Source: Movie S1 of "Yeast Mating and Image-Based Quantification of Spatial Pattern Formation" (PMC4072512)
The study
The authors combine confocal imaging of mixed populations of haploid budding yeast (Saccharomyces cerevisiae, mating types MATa and MATα) with a reaction-diffusion model, to estimate how the pheromone α-factor is distributed outside the cells. MATα cells secrete α-factor; MATa cells sense it and secrete Bar1, a protease that degrades it.

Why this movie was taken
It places a live mixed culture beside the model's calculation for the same field. Left: overlay of bright field, GFP (green, Fus1-GFP in MATa cells, a reporter of pheromone pathway activation) and mCherry (red, expressed from the TDH3 promoter in MATα cells, marking mating type and position). The MATa strain appears to be BAR1 wild type. Scale bar 20 µm; a clock in minutes is printed, from 0 to 170 min. Right: simulation, not imaging, on a grid made from the microscope image; MATα cells are dark red, MATa cells white, axes in µm. Background colour is α-factor, from blue (10) through white to red (35 molecules/µm²). One second of movie is 5 min.

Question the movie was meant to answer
How do the cells' reporter signal, shape and growth change over time, and how does the simulated α-factor level vary in time and space alongside them?

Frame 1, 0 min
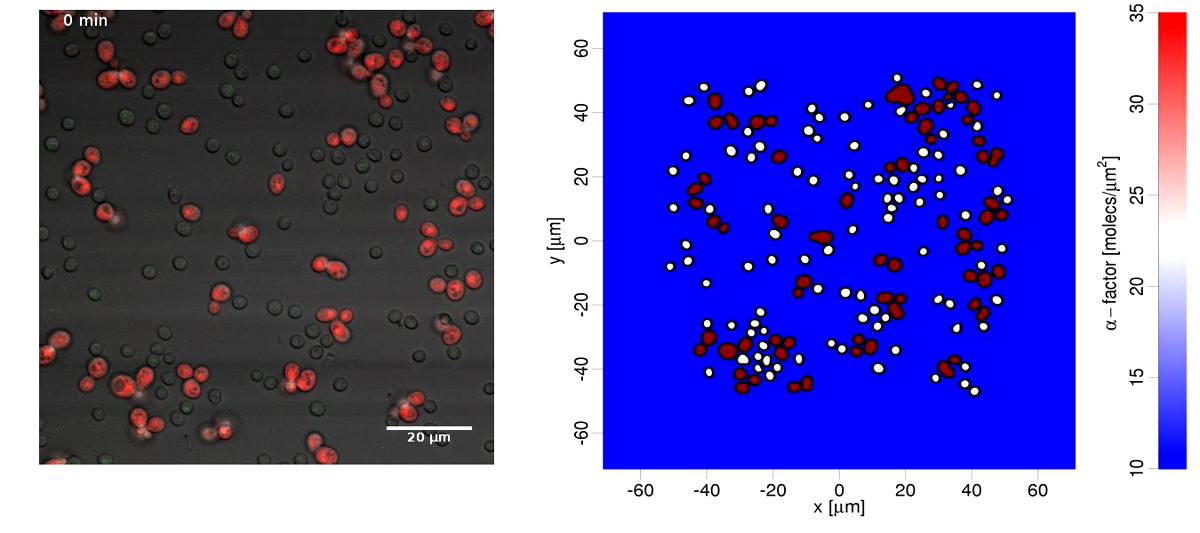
This is a courtship between the two haploid mating types of budding yeast. MATα cells, marked by mCherry, secrete α-factor; MATa cells bind it with the receptor Ste2, whose G protein and MAP kinase cascade induces mating genes such as FUS1, arrests the cell in G1 and directs growth into a mating projection. MATa cells also secrete Bar1, which cleaves α-factor, so each receiver helps shape the signal that it and its neighbours sense. The experiment asks how scattered sources and scattered sinks pattern the pheromone, and whether MATa responses follow that pattern.

At 0 min the MATa cells look essentially unstimulated. They are round, without projections, and Fus1-GFP is at most a faint trace in a few, probably basal expression or autofluorescence. Most are small and unbudded, which suggests G1, when yeast can respond fully to pheromone; this could reflect how the culture was prepared. Many MATα cells are larger and sit in pairs or small groups, some with evident buds, so they were probably dividing recently. Some MATa cells touch MATα cells while others lie several cell diameters away, giving a range of likely exposures. The model starts with α-factor uniformly at the bottom of its scale, with no gradient yet; this is calculated, not measured.

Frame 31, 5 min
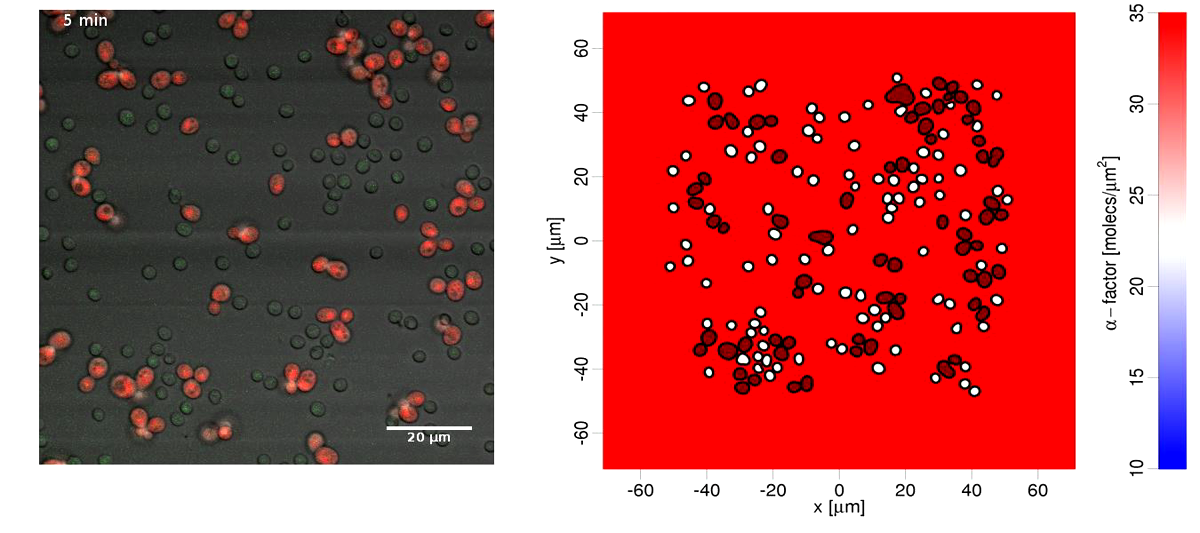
In the model, secretion far outruns removal: α-factor climbs from the bottom of the scale to its ceiling across the whole field within little more than the first minute, then stays there to 5 min. It rises first around the MATα cells, especially where they are dense, and last at the cell-poor margins. α-factor is a 13-residue peptide that should diffuse across this field in seconds to tens of seconds, so sources quickly blend into a shared pool. Unstimulated MATa cells already secrete some Bar1, and α-factor induces more (PMC5007329), so degradation is probably present but still low. The saturated scale could hide remaining gradients.

The living MATa cells show no clear response yet: they stay round, without projections. Their slight gain in green signal comes with a similar haze over the medium, so at least part of it is a change in background or display. In other work, receptor and MAP kinase signalling starts within minutes, but FUS1 transcription, translation and GFP maturation take longer, so early signalling would be invisible here.

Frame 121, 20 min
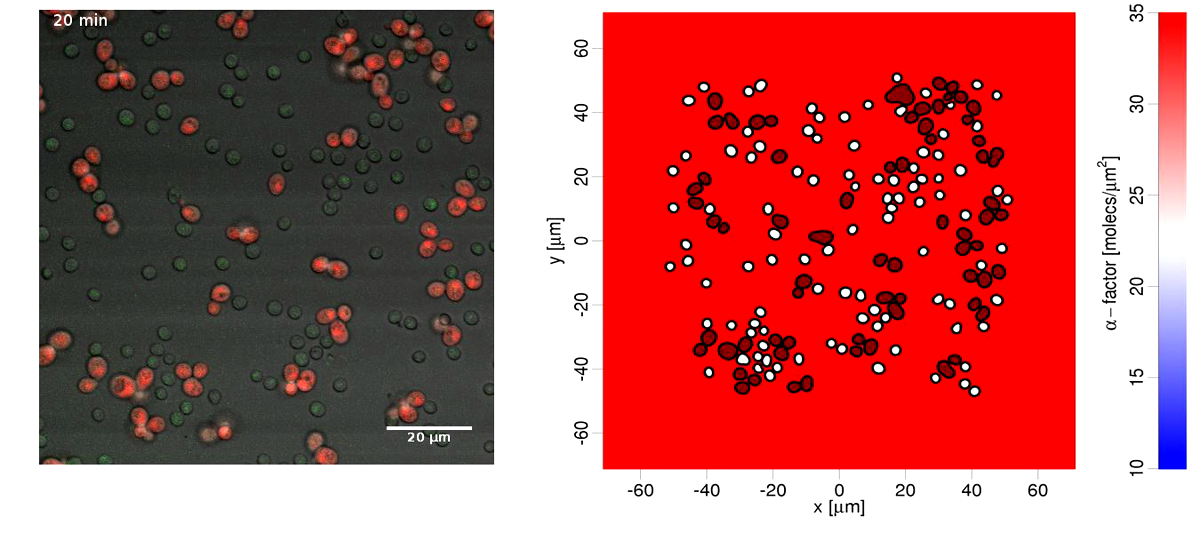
The MATa cells are beginning to express the mating reporter. Between 5 and 20 min the typical cell's Fus1-GFP rises by only about half above the surrounding medium, and a few cells rise more clearly, with or without a MATα neighbour. This is an early, uneven induction at the limit of detection. All remain round, without projections. In the model, α-factor stays at or above the top of the scale everywhere, so Bar1 has not brought it back into the displayed range, and any gradients would be hidden. If the modelled level is right, α-factor supply does not hold the cells back; making and maturing the reporter and polarising growth probably set the pace.

MATα cells keep dividing. A tiny mCherry-positive outgrowth beside a MATa neighbour becomes clearer by 15-20 min, and another appears in the dense MATα cluster. These are probably new buds, suggesting that these cells have not arrested in response to a-factor, though early projections cannot be excluded. Elsewhere, a MATα cell's blurred companion sharpens, more likely by settling into focus than by growing.

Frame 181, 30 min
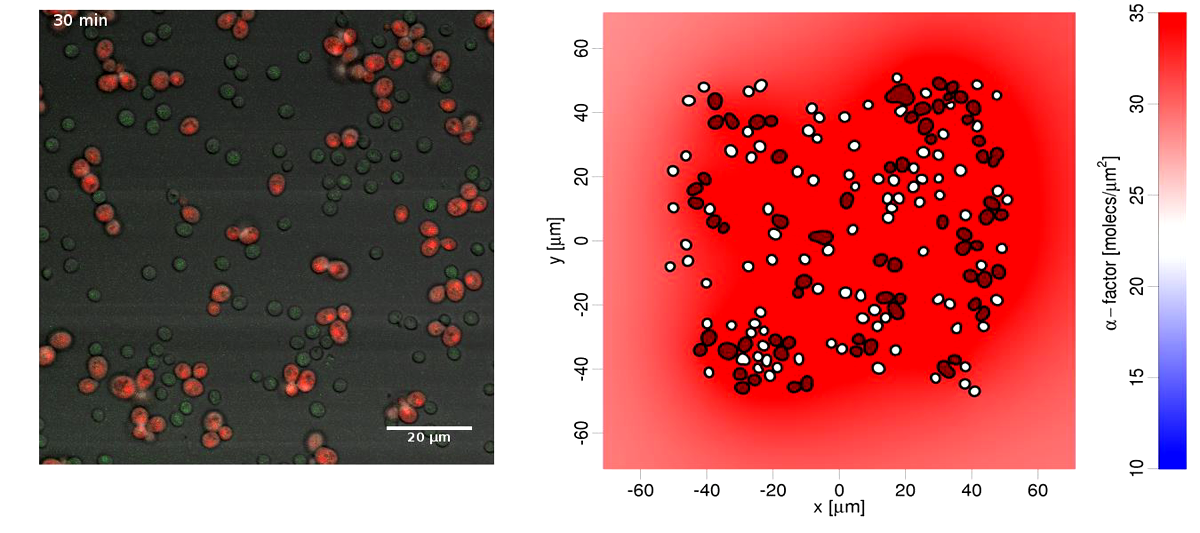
In the model, α-factor removal abruptly outpaces secretion at the 30 min mark. The pool sits at the ceiling until then, and this frame catches the start of the fall: the cell-poor margins drop to roughly 28-30 molecules/µm², while the cell-rich area stays at or above the ceiling. The high zone extends furthest around the dense MATα cells on one flank and is lower toward the opposite edge, where sources are sparser. More Bar1 activity would do this, because a shorter peptide lifetime lowers the whole pool and lets each molecule diffuse less far from its source. So sudden a start points to a stepped change in the model's inputs rather than Bar1 building up gradually, although the saturated scale could have hidden an earlier decline.

The MATa cells show no matching change: they remain round, and their faint, uneven Fus1-GFP is little different from 20 min, with the same cells brightest. The MATα outgrowths seen earlier are now plainly larger, as expected for buds. Several blurred MATα cells come into focus and shift, probably settling or tipping.

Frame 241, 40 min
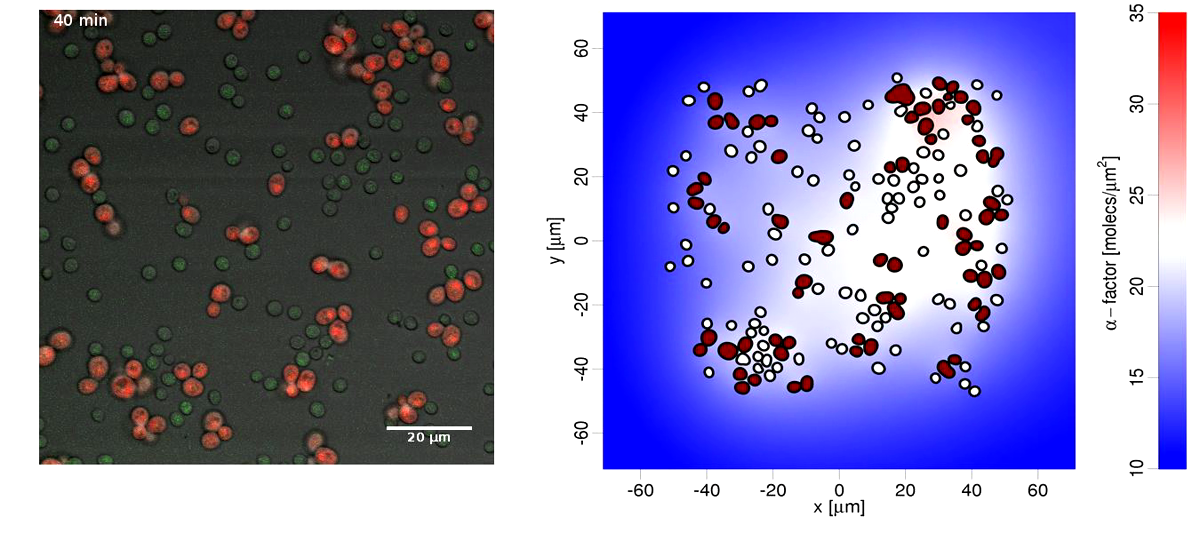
In the model, the pheromone pool reaches a new balance: α-factor drops steeply within about two minutes of the 30 min mark, then holds steady to 40 min. Secretion now matches loss through Bar1 and diffusion. What remains is a broad gradient, roughly 24 molecules/µm² in the densest MATα cluster, 19-23 across the source-rich side, about 17 on the sparser flank and near 10-11 at the empty margins. Individual MATα cells create no obvious peaks, so diffusion still blends neighbouring sources, and position within the community sets the calculated exposure.

The living MATa cells do the opposite of the model pool: Fus1-GFP is now rising in many of them. The typical cell's signal above the medium grows by about half between 30 and 40 min, more than the small background rise, although some cells stay dim. Reporter synthesis and maturation lag receptor activation, so this gain probably reports signalling begun during the early high-pheromone period. The cells stay round and without projections, so gene induction comes before visible shape change.

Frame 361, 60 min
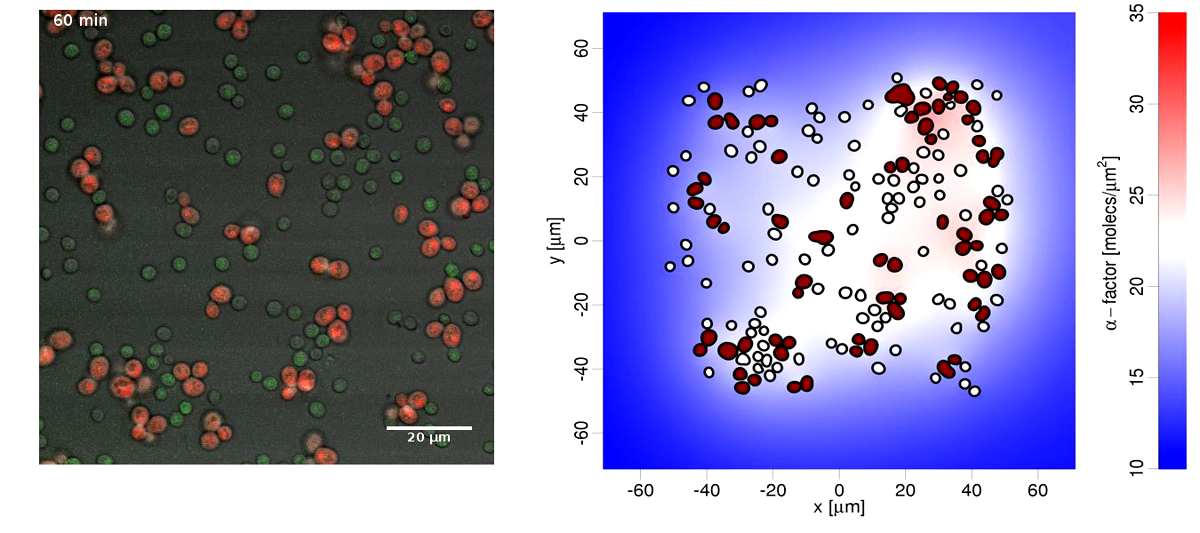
Fus1-GFP induction has become general in the MATa cells: between 40 and 60 min the typical signal above the medium rises by about a third, with the brightest cells rising too. Some stay dim, including many in the MATa-dense group that the model places at fairly high α-factor, so average exposure alone does not explain the differences. MATa cells remain round, without projections or clear new buds, but they are growing: their outlines are roughly a tenth wider than at 0 min. Growth without budding fits G1 arrest. MATα cells instead keep dividing, and the buds first seen before 20 min have become small cells.

The modelled pool holds level until the 60 min mark, where α-factor starts to climb, by about 1 molecule/µm² almost equally across the field in this frame. It reaches about 24-25 along the MATα-rich flank and 18 on the sparser side. Net secretion must again exceed loss. Such a sudden start after a flat half hour resembles a stepped change in model inputs more than gradual feedback between the cells.

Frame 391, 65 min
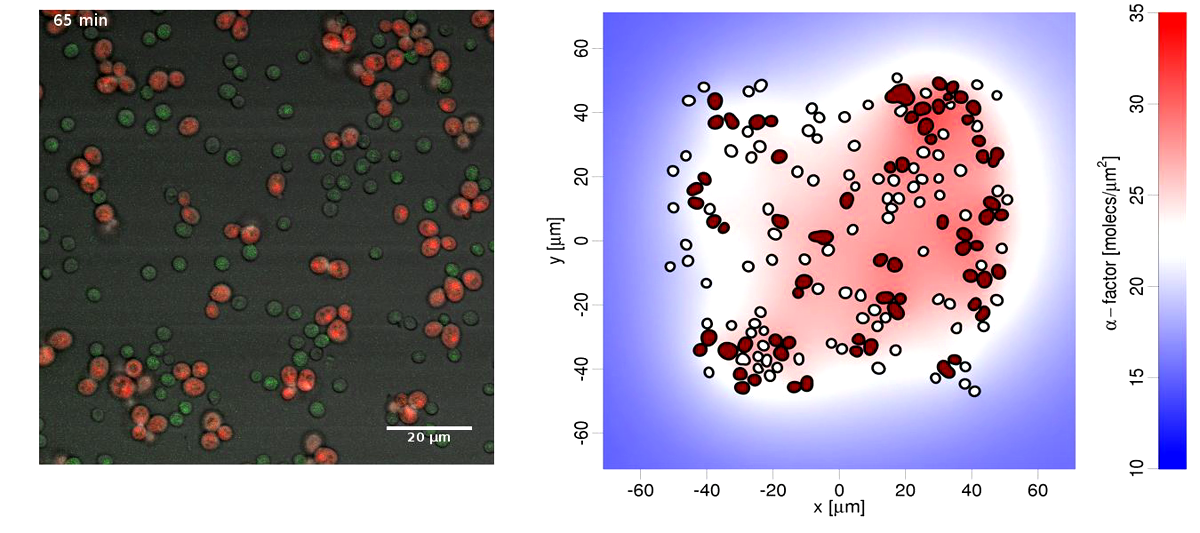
The modelled community has shifted to a fuller α-factor pool. The rise is complete within about two to three minutes of the 60 min mark and then stops at a new balance near 26-29 molecules/µm² on the MATα-rich flank and 21-24 on the sparser side. Nearly the same amount is added everywhere, so the cell-poor margins climb from about 10-11 to 15-18, a larger proportional gain than near the sources. Stronger secretion alone should scale the whole profile in proportion, so slower effective degradation by Bar1, letting each peptide last longer and travel further, is the likelier driver.

The living MATa cells show no comparable jump. They stay round, and Fus1-GFP barely changes: brighter and dim cells largely keep their ranks, even as neighbours, pointing to persistent cell-to-cell differences. One MATα cluster shifts and sharpens, probably by settling.

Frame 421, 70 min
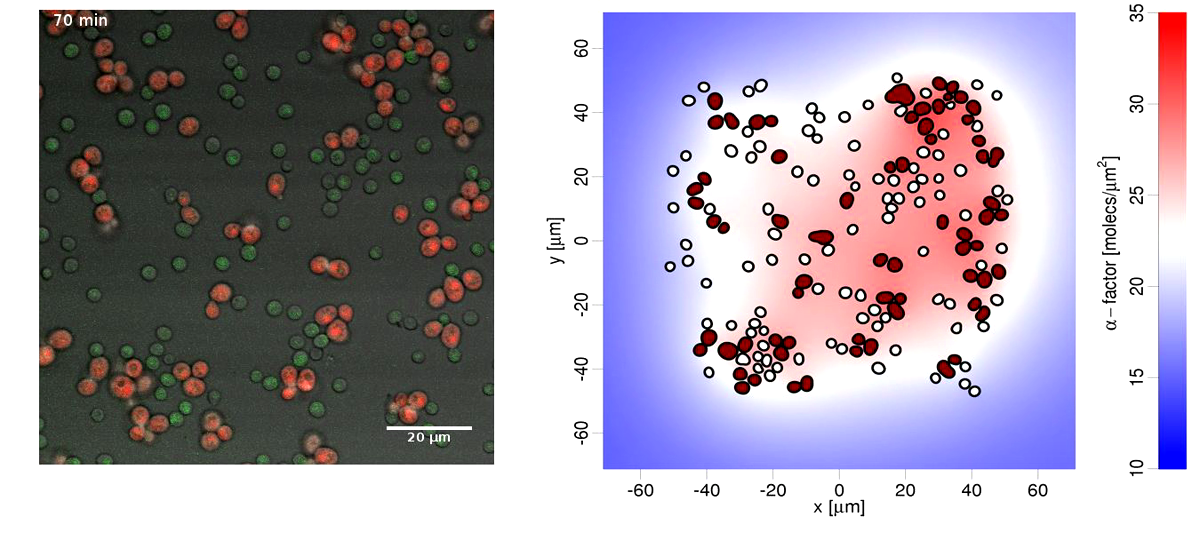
The modelled pheromone pool has reached its new balance: α-factor does not change between 65 and 70 min, with the same broad gradient from the dense MATα flank to the sparser side. The step at 60 min was absorbed within two to three minutes, roughly halving its remaining distance every 20 seconds, so in the model each peptide probably survives well under a minute before Bar1 cleaves it or it diffuses away. The pool therefore settles quickly to match current secretion and removal, and keeps little memory of earlier levels.

The living MATa cells do not visibly change. They stay round, without projections or new buds, and the Fus1-GFP differences between cells persist: dim cells still sit beside brighter ones, even next to the same MATα group. Five minutes is probably too short for newly made reporter to reveal the modelled rise. The MATα pairs and clusters also hold their shapes, including one isolated cell with a tiny outgrowth, probably an early bud.

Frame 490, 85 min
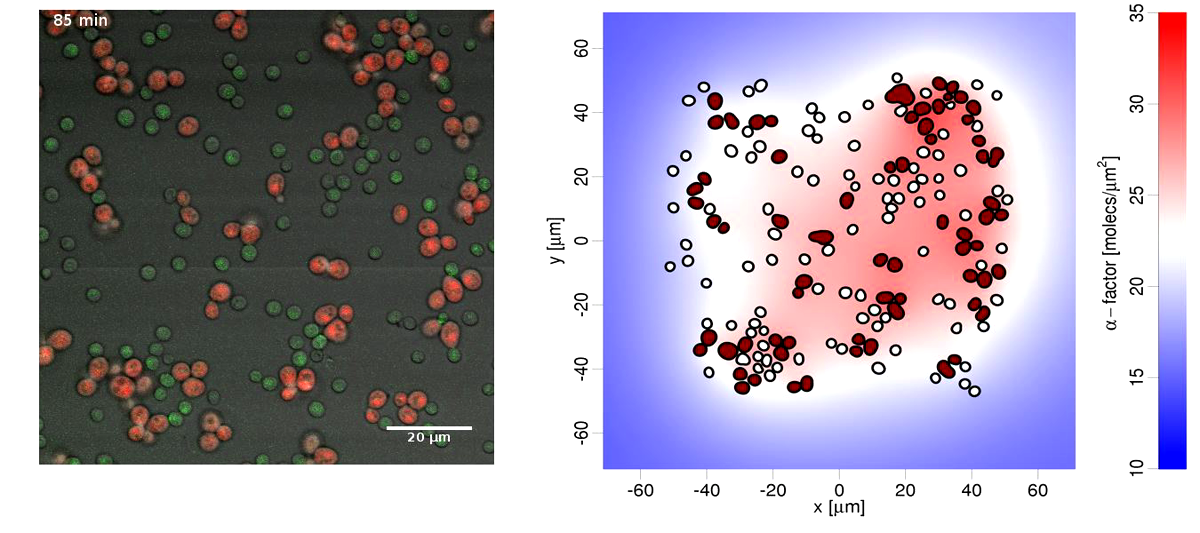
The first partner-directed secretion appears. A small MATa cell wedged between MATα cells on the MATα-rich flank gathers Fus1-GFP into a bright spot where it meets one of them; the spot emerges at 75-80 min and is clear by 85 min. Fus1 is a membrane protein delivered to mating sites, so this cell has probably polarised toward that partner. A MATa cell above another MATα cell on this flank is also brighter along the contact. A MATα cell beside the wedged cell narrows toward a different MATa cell, probably by early polarised growth. Other MATa cells stay round with diffuse Fus1-GFP, which has risen modestly since 70 min.

The modelled α-factor pool is at steady state: it does not change from 70 to 85 min, so secretion balances loss through Bar1 and diffusion. One MATα pile toppled into a flat group of separate cells by 75 min, but the model keeps its compact outline, so its geometry does not follow the live cells. The spreading is settling, not division. The isolated MATα cell's tiny outgrowth enlarges slightly into a rounder knob on a narrow neck, favouring a slow bud over a mating projection.

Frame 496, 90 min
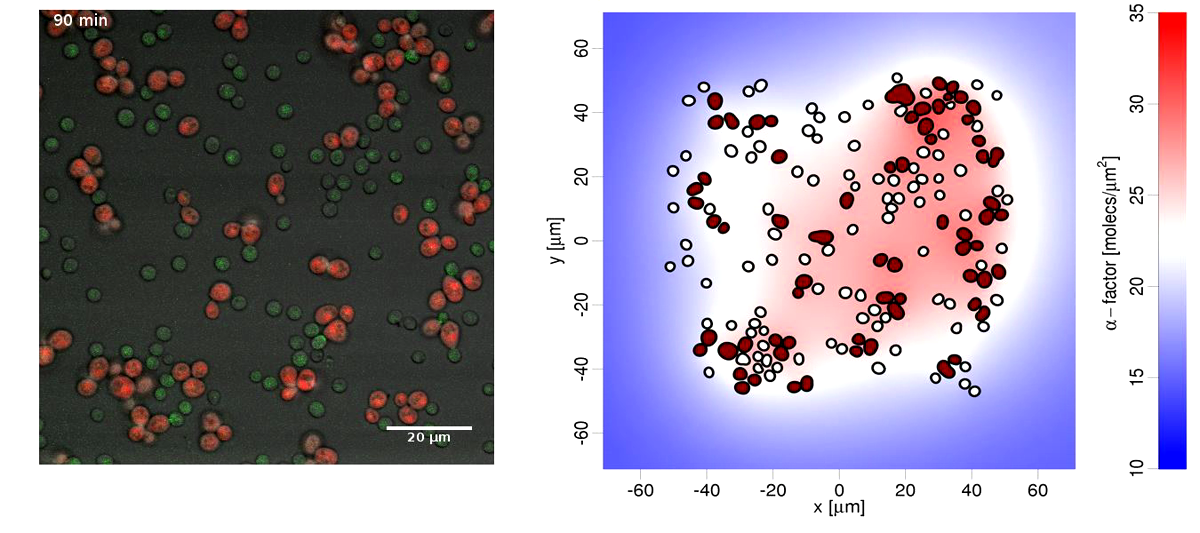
Polarised courtship on the MATα-rich flank holds. The wedged MATa cell keeps its Fus1-GFP concentrated at the contact with one MATα cell, even though the whole green background dims in this frame, so the focus at 85 min was not a passing fluctuation. Beside the MATα trio, a MATa cell now carries an arc of Fus1-GFP on the rim facing its partner, a second likely site of directed delivery. The MATα cell that narrows toward another MATa neighbour keeps its taper. All these pairs are still separate bodies, and fusion is not visible.

Most MATa cells stay round, with the same bright and dim individuals. The small dimming of many is shared with the medium, so it does not report lost signalling.

The modelled α-factor pool begins to slip at the 90 min mark, by well under 1 molecule/µm² and about equally everywhere. The isolated MATα cell with the small bud shows no clear further growth.

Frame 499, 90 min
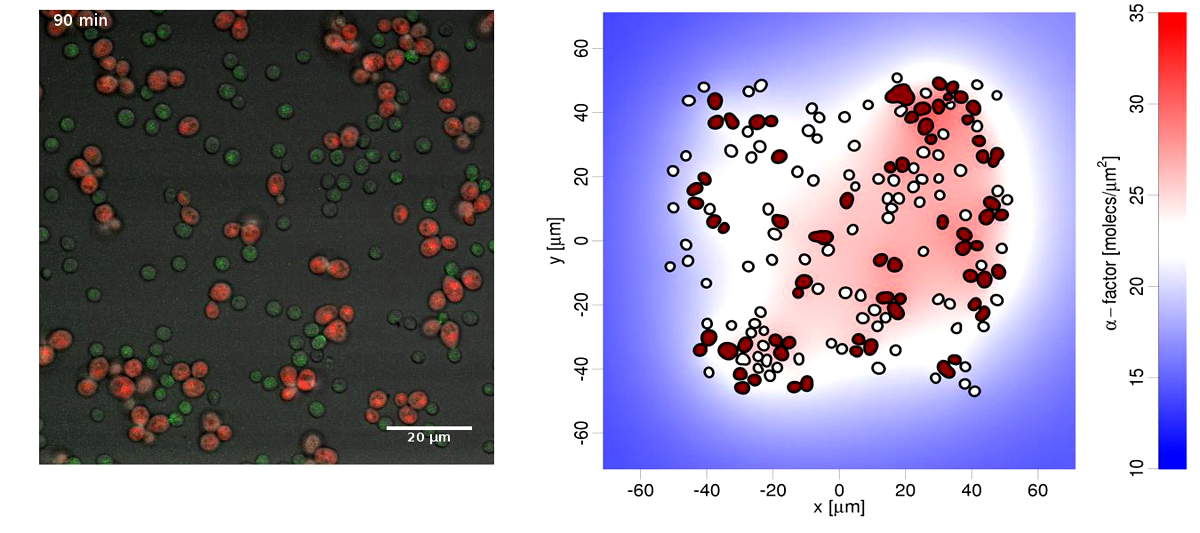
In the model, α-factor removal has again edged ahead of secretion, and the small slip at the 90 min mark is becoming a real decline. Both frames carry the 90 min clock and the same live image, so the change covers well under a minute and says nothing new about the MATa response, the polarised pairs or the bud.

The level drops by somewhat less than 1 molecule/µm² and almost equally everywhere: the core around the dense MATα cells falls to about 27-28, as the sparser flank slips below 22 and the margins to about 14-15. An equal loss is proportionally larger at the margins, the reverse of the pattern seen after 60 min. Weaker secretion alone should lower the profile in proportion, so stronger degradation by Bar1, which shortens how far each peptide travels, is the likelier cause. The cell outlines stay fixed, so moving or growing cells are not driving it. Probably the modelled rates have changed in another step, as they seemed to at 30 and 60 min.

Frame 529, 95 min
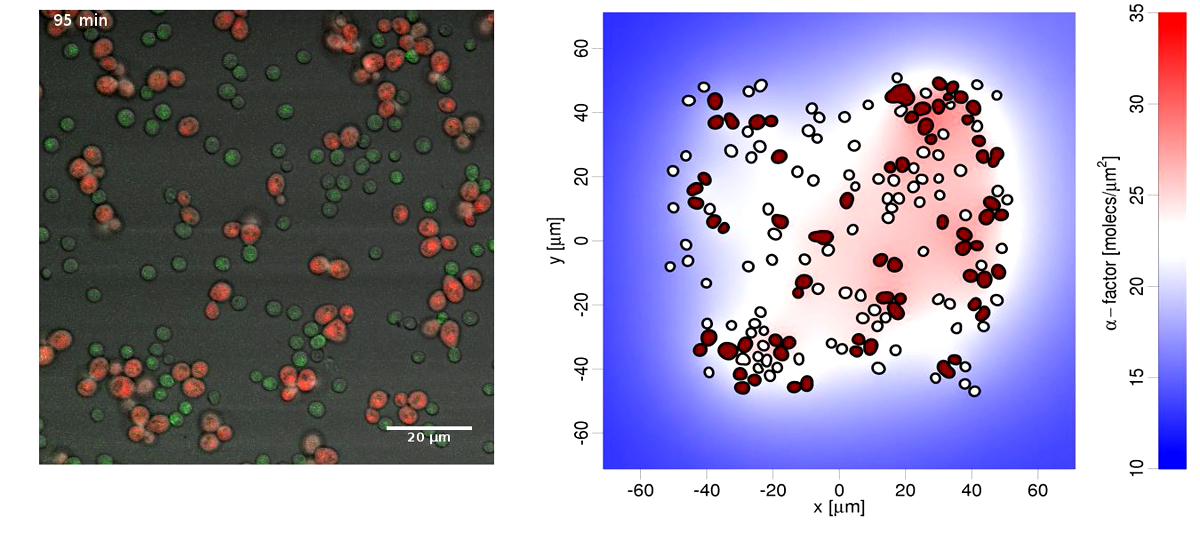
Courtship continues at a few contacts. The wedged MATa cell on the MATα-rich flank keeps its Fus1-GFP concentrated against one MATα cell, and the MATa cell beside the MATα trio keeps a bright rim on the side facing its partner, now across two time points. Persistence makes polarised delivery more likely than noise. The flank MATα cell that narrows toward another MATa cell keeps its taper. Away from the flank, an isolated MATα cell is just starting to narrow toward the MATa cell it touches, but that MATa cell's Fus1-GFP shows no concentration on the facing edge. No pair has visibly fused.

Other MATa cells stay round; their slight brightening is largely shared with the medium. The small MATα bud has not clearly grown.

The modelled decline is already over. α-factor fell by about 1 molecule/µm² further, equally in core and margins, within two to three minutes of the 90 min mark, and now sits level at about 26-27 in the core and 14 at the margins. Exposure near the pairs stays substantial, so this drop probably leaves their signalling active.

